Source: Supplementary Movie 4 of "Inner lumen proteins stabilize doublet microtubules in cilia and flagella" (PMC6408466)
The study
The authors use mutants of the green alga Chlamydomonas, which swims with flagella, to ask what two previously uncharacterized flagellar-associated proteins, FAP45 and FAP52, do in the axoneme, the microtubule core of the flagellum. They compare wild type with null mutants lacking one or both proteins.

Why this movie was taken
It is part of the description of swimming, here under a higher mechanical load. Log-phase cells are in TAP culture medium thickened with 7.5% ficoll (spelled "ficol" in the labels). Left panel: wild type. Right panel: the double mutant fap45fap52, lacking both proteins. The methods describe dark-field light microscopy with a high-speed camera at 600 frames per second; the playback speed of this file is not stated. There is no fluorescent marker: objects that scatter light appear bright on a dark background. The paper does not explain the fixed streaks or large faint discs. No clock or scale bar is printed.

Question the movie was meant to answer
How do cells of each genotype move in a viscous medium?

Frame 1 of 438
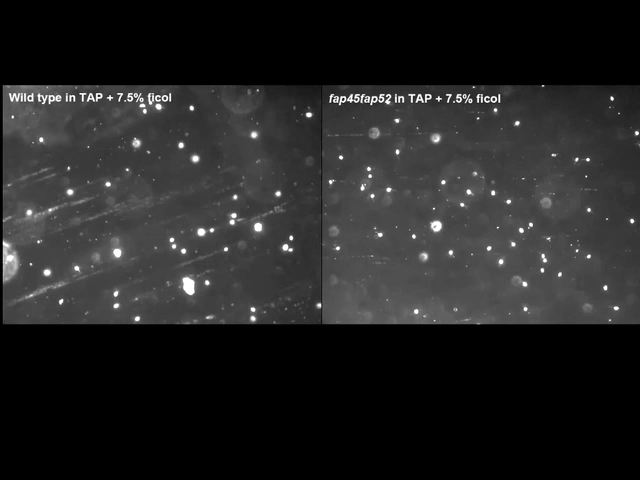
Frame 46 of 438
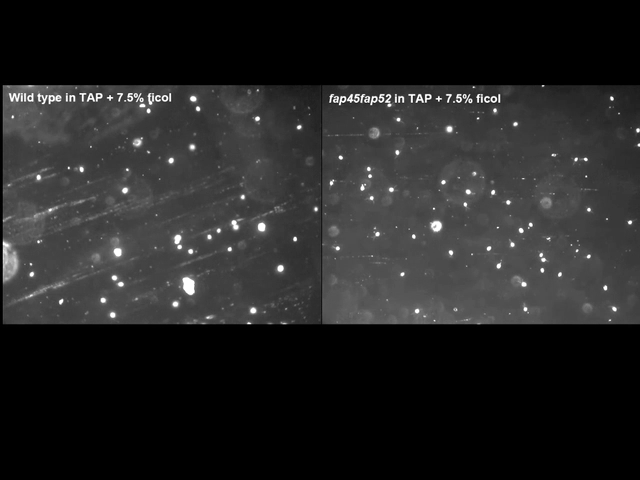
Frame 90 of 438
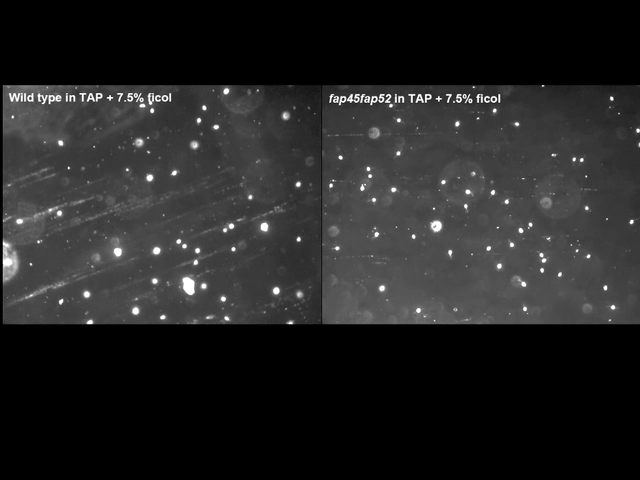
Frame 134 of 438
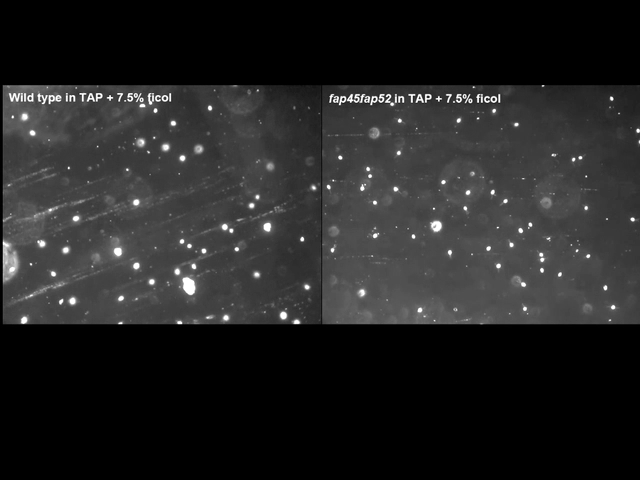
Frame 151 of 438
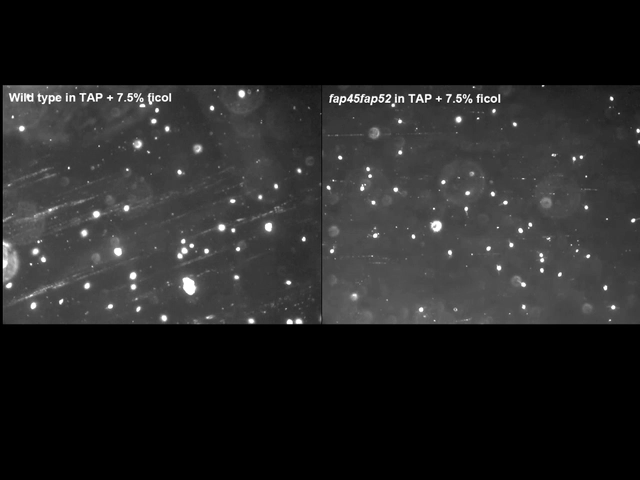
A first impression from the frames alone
The load defect looks closer to all-or-none than to a uniform slowing. Seen: two double mutants travel for long stretches, the steadier one at about half the usual wild-type pace, while nearly all others make almost no net progress. Few cells occupy the middle of the range. Established: without inertia, a uniformly weaker beat should make every cell slower in proportion, not leave most at zero. Inference: axonemes lacking both B-tubule proteins may stall above a load threshold, with a few cells below it. Alternatively, the population may mix motile cells with cells that are inactive, attached or short of flagella. The background does not predict which of these applies.

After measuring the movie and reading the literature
Stopped mutant algae creep with flagella held out
In thickened medium 2 of 44 tracked mutant objects swam and 42 did not, much as the paper reports, but 28 of those 42 crept slowly and 25 of the 28 showed flagella held in place with no visible beat, some of them moving as surface-gliding cells do.

What cannot be decided here comes first. The movie has one ficoll level and no washout, so neither a stall threshold nor recovery can be tested, and no faint beating flagellum in focus is available to prove that a small beat would be seen.

What is seen is a split, already counted in the paper as 67 of 78 double mutants stopped. In this field 2 of 44 tracked mutant objects swim, 28 creep and 14 are inert, with gaps between the groups. The steadier swimmer moves at 54% of the wild-type median; the other moves in fits and passes through the middle speeds. Supplementary Fig. 3 also shows graded, shortened mutant paths. Slowing and stopping therefore coexist, and a strict all-or-none reading fails. The wild-type panel is not uniformly motile either: about 20 of 44 objects per frame are slow, many carried by flow.

The addition is the state of the stopped cells. Creepers travel a median of 7 pixels while inert neighbours stay put. In 25 of 28, a flagellum-like line is visible in at least half of the samples and is found again at the same angle in most single frames; all 28 exceed an off-cell placebo, although background specks raise that placebo in a few cells. Most creepers are therefore not flagella-less.

Gliding is the best account for some of them. When the two flagella point in opposite directions, cells move along that line: 30 of 38 samples along it and none across it, in 11 cells. Three results limit this. Samples with flagella closer together show no excess alignment. Only 7 of 14 scorable cells are mostly in the opposed posture. Estimated creep, 1.7 to about 5 micrometres per second depending on the measure, exceeds published gliding of 0.86-1.49, on an inferred scale. Creepers also shake more than inert objects. I put gliding in at least a subset at about 60%, and gliding as the account of most creepers at about 40%; weak beating remains the main rival.

Movie 1, without ficoll, lacks the large excess of stopped mutants: 28-29% of track time is slow against 22-26% in wild type. This fits dependence on the medium, but the preparations differ. Sampling near the glass also means 2 of 44 is not a population rate.

The split is thus in the source paper. What remains as new is a modest detail about one field of cells. High-speed imaging of the same cells before, during and after ficoll, with gliding blocked, would decide it.

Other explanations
1. Stall above a load threshold (the reader's idea), about 45% as the reason swimming stopped; it can coexist with gliding. For: gap in speeds; no large excess of stopped mutants in TAP, where mutant velocities are lowered but mostly above zero (Fig. 1g). Against strict all-or-none: the second swimmer moves in fits, and Supplementary Fig. 3 shows about ten graded mutant paths, by eye about 13-45 um/s net against about 46-75 in wild type. Needs stepped ficoll and washout: cannot be run.
2. Weak beating or twitching near the glass, about 30%. For: shaking; motion toward flagella; no gliding signature in samples with flagella <150 degrees apart. Against: flagellar lines keep position in single frames; motion along opposed flagella.
3. Inactive, dead or flagella-less cells. Possible for the 14 inert objects and wild-type drifters; does not fit 25 of 28 creepers. As the main cause, about 10%.
4. Sampling near the glass: in-focus cells are settled ones, and both swimmers are out of focus part of the time. Probably contributes; 2 of 44 is not a population rate.
5. Drift or tracking noise: excluded for creepers, since inert neighbours move <0.01 px/frame; real for many slow wild-type tracks, which are carried by flow.

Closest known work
Nearest for the split: PMC6408466 (source, opened), same experiment and 67 of 78 stopped; left as new is only that many stopped cells creep with flagella held out. Nearest for the creep: PMC3679542 (opened, passages), IFT-dynein-driven gliding with the flagellum leading, 0.86 um/s (two flagella) and 1.49 um/s (pf18, one flagellum); same direction rule, somewhat slower, no ficoll or FAP45/52. PMC10966395 (opened, passages): other Chlamydomonas mutants in stepped Ficoll, graded speed and force, motile cells primarily selected. PMC6994238 (opened, passages): inner-junction structure; no load test in the passages read. PMC7606486, PMC10319328 (abstracts only): CFAP45 and CFAP52 loss lowers mammalian sperm motility.

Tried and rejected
Two-class reading: rejected, three groups. Drift as the source of mutant creep: rejected by inert neighbours. All slow wild-type tracks as slow swimmers: rejected, many share one drift. Gliding as the account of all creepers: narrowed, because alignment fails for flagella <150 degrees apart and only 7 of 14 scorable cells are mostly opposed. The earlier pooled alignment of 28.8 against 39.9 degrees did not separate gliding from swimming toward the flagella. Wild-type swimmers as a beat control: limited, since they move and change focus. Movie 1 search for creepers: inconclusive. Movie 3 speeds: not used quantitatively. Wobble period to set the frame rate: too scattered.

